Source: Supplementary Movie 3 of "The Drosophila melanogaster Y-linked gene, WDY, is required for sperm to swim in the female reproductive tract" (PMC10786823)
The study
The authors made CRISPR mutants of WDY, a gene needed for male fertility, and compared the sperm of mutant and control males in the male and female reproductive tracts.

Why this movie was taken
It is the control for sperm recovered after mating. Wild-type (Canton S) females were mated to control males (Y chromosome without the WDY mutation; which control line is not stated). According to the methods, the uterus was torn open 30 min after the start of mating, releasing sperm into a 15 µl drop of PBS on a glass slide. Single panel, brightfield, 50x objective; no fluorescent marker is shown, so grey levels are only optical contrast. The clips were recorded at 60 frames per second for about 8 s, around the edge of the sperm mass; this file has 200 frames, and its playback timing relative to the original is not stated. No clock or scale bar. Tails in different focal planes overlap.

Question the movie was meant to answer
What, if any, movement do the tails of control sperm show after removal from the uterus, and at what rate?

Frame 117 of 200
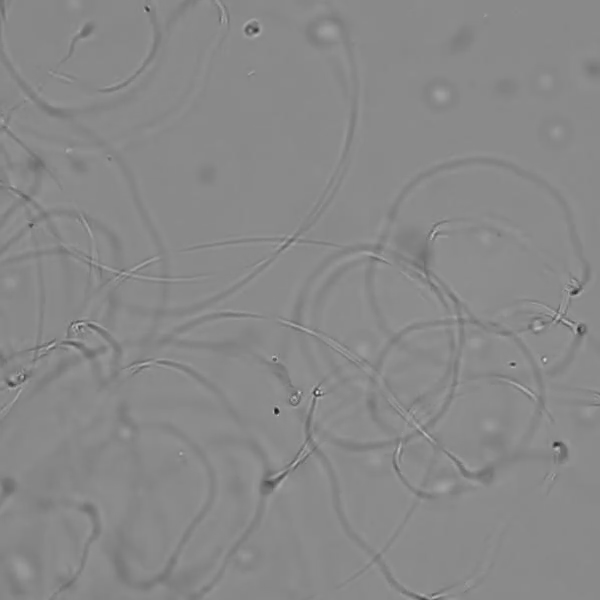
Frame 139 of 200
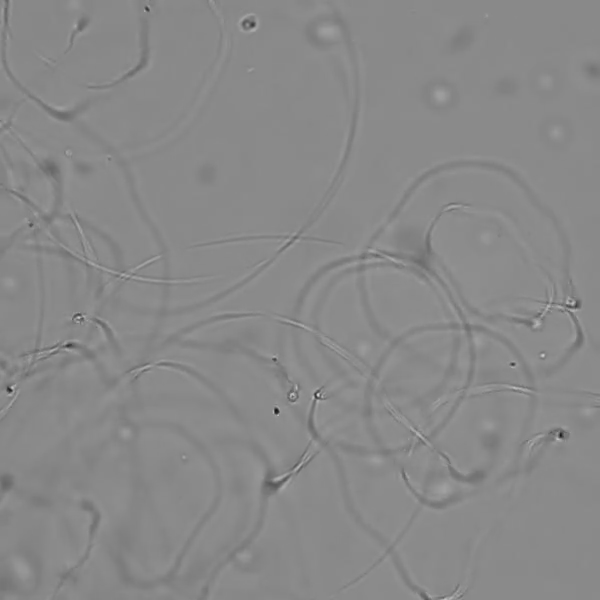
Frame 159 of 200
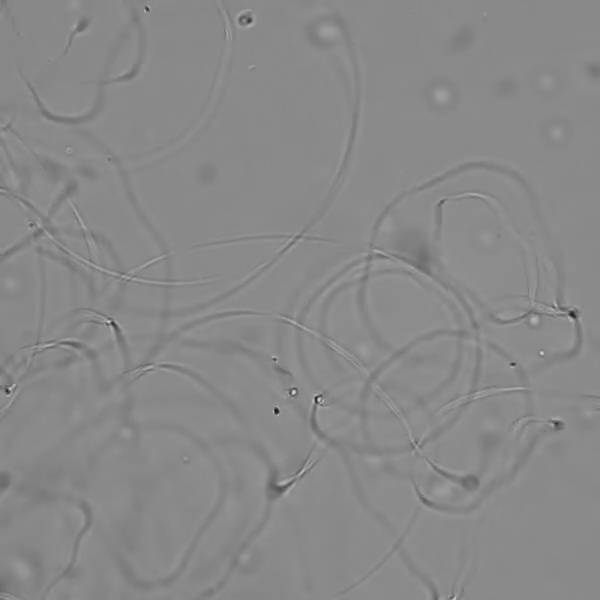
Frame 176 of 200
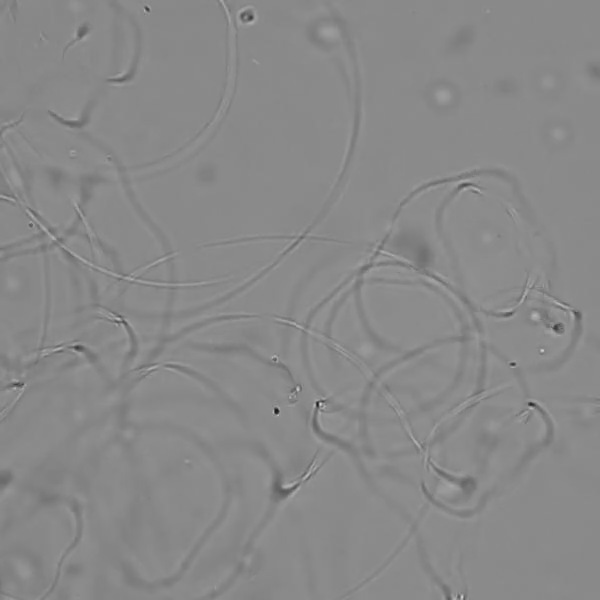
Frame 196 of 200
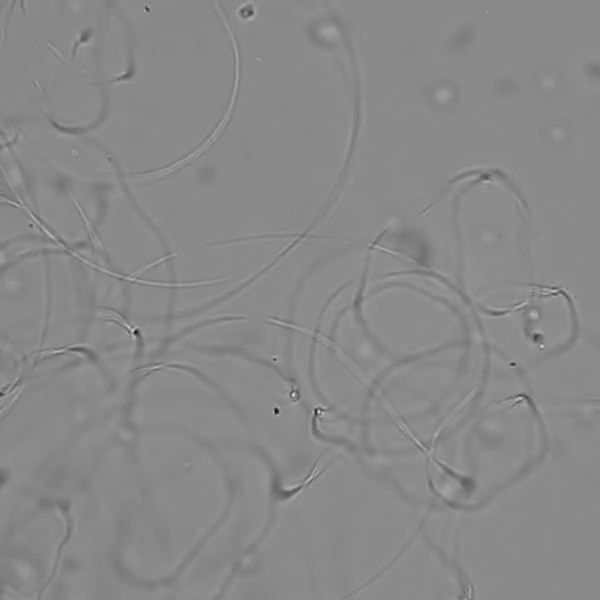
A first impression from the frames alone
The outer hook takes up its neighbour's rhythm as the free arch's end reaches it. Seen: the outer hook repeats every six to seven frames until about frame 117. Weaker extra folds then appear from about 121, and it repeats every three to four frames from about 143. In the same window the free arch's end, already beating about every three frames, comes down to the hook (about 109-120), overlaps it (about 143-160) and lies inside it from about 165. Inference: contact or hydrodynamic coupling may have recruited the slower tail to the faster rhythm. The notes considered beat evening and lower load, but did not link the change to this arrival. It is a single coincidence in time, and the two tails may be in different focal planes.

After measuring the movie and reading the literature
Two sperm tails meet but keep different rates
In the one fly sperm encounter examined, a tail did switch from repeating every six to seven frames to about every three and a half as a neighbour arrived, but the neighbour was by then beating faster still, so the tail did not take up its rhythm.

Untested first: depth, true frame timing and repetition. This is one pair of tails in one movie, and a coherence test for weak coupling proved too non-specific to use.

Drosophila sperm tails are long, and many cross around a dissected mass. The first reader saw one tail, the outer hook, change its repeat as a neighbouring arch's beating end arrived, and proposed that it took up the neighbour's rhythm.

The change in the hook is seen. It repeats about every 6.5 frames at first and every 3.6 frames over frames 143-200. The arrival is seen too: the arch end descends, overlaps the hook at about frames 143-160, then lies inside it. No frames are repeated or spliced.

The proposed link fails where it can be tested. When the tails overlap, the arch no longer beats at the rate the hook is said to adopt. It was near 3.5 frames early, sped up during the approach, and runs near 2.5 frames from about frame 118. Over frames 143-200 the rates are 0.402 and 0.275 cycles per frame, a slip of 7.2 cycles; the arch is faster in 6 of 6 overlapping windows. Two parts of the hook, measured the same way, agree in 3 of 3 windows. Free phase drift was the first reader's own refutation. Aliasing cannot hide one-to-one locking, because equal true rates look equal (inference).

Timing gives weaker support. The faster component is in the hook from the start, and the hook briefly sped up at about frames 56-72 with the arch end about 100 pixels away. In most of the hook the lasting shift starts before overlap, at about frames 93-105.

Some results point the other way. The hook's apex changes close to overlap. The two tails had nearly equal fast rates while apart. Short-window coherence between them was raised in two windows, but not in the tip's core, and a distant tail passed as well. A 3:2 ratio slips only 1.2-1.4 cycles and is not firmly excluded. Influence without locking therefore stays possible.

What remains is an unexplained change of stroke, or of its appearance, in one tail. The paper reports only beat rates of the fastest tails and left out overlapping ones. Locking of close flagella with rates up to about 10% apart is known in Volvox; this pair differs by over 30%. Low interest.

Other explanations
1. Hook recruited one-to-one to the arch, 3%. FOR: late hook rate resembles the arch's early rate. AGAINST: different rates at overlap, 7.2 cycles of slip.

2. Influence without 1:1 locking (altered stroke, or a 3:2 ratio), about 12%. FOR: apex shift near overlap; arch speeds up on approach; raised coherence in two windows; 3:2 slip only 1.2-1.4 cycles. AGAINST: coherence not specific to the tip; earlier hook excursion with no arch end near.

3. Change of view or focus as the hook drifts, about 40%. FOR: the dark in-focus bend fades after about frame 37; slow share depends on region. AGAINST: early and late repeats are both plain by eye.

4. Spontaneous or load-related change of stroke, about 45%. FOR: both components coexist from the start and their balance wanders. AGAINST: no centreline or load measured, so untested.

5. Arch acceleration is a folded second harmonic of 0.29, about 15% (a separate question, not part of the sum). FOR: pure second harmonic would fold to about 0.41. AGAINST: intermediate 0.34-0.35. Even then the hook is not in a clean 2:1 ratio over 143-200 (2.7 cycles of slip), although over 165-200 the slip is only 1.5.

6. Duplicated or spliced frames, under 1%.

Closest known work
- PMC4113993 (opened), nearest: two separate Volvox flagella lock through fluid when close, with intrinsic rates up to about 10% apart, and drift when far; it cites bull sperm synchronising when close. Same question; here one sperm pair differs by over 30% and drifts. Left as new: only one unlocked fly-sperm pair, which is unsurprising.
- PMC5680276 (opened): human sperm tail carries a fundamental and a second harmonic of changeable balance. Resembles the hook's two components; different species, no neighbour.
- PMC3098850 (opened): Drosophila sperm beat faster from uterus than from seminal vesicle; rates only, no pairs.
- PMC3973360, coupled Chlamydomonas flagella that lock and slip: search result only.

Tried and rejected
- One box over hook and arch: mixes the tails late; replaced by moving tip and arm-only boxes.
- Single principal-component peak picking: ragged intervals.
- Complex demodulation: returned its preset frequency for either tail.
- Coherence test: too short and non-specific. The same-tail control passed in 2 of 3 windows (0.77 against 0.54; 0.98 against 0.92) and failed in 143-200 (0.73 against 0.75); a distant tail passed in 165-200. Not used for or against coupling.
- Tile survey for 2:1 pairs: main 15 of 542, Movie 1 47 of 844, Movie 4 82 of 972, Movie 2 238 of 1268, mostly low frequencies in crowded tails; not evidence of repeats. In the main movie 109 of 381 neighbouring fast tile pairs differ in rate, 272 do not; tiles are not tails.
- Not runnable: contact depth, true frame timing, repeat encounters, micropipette test.

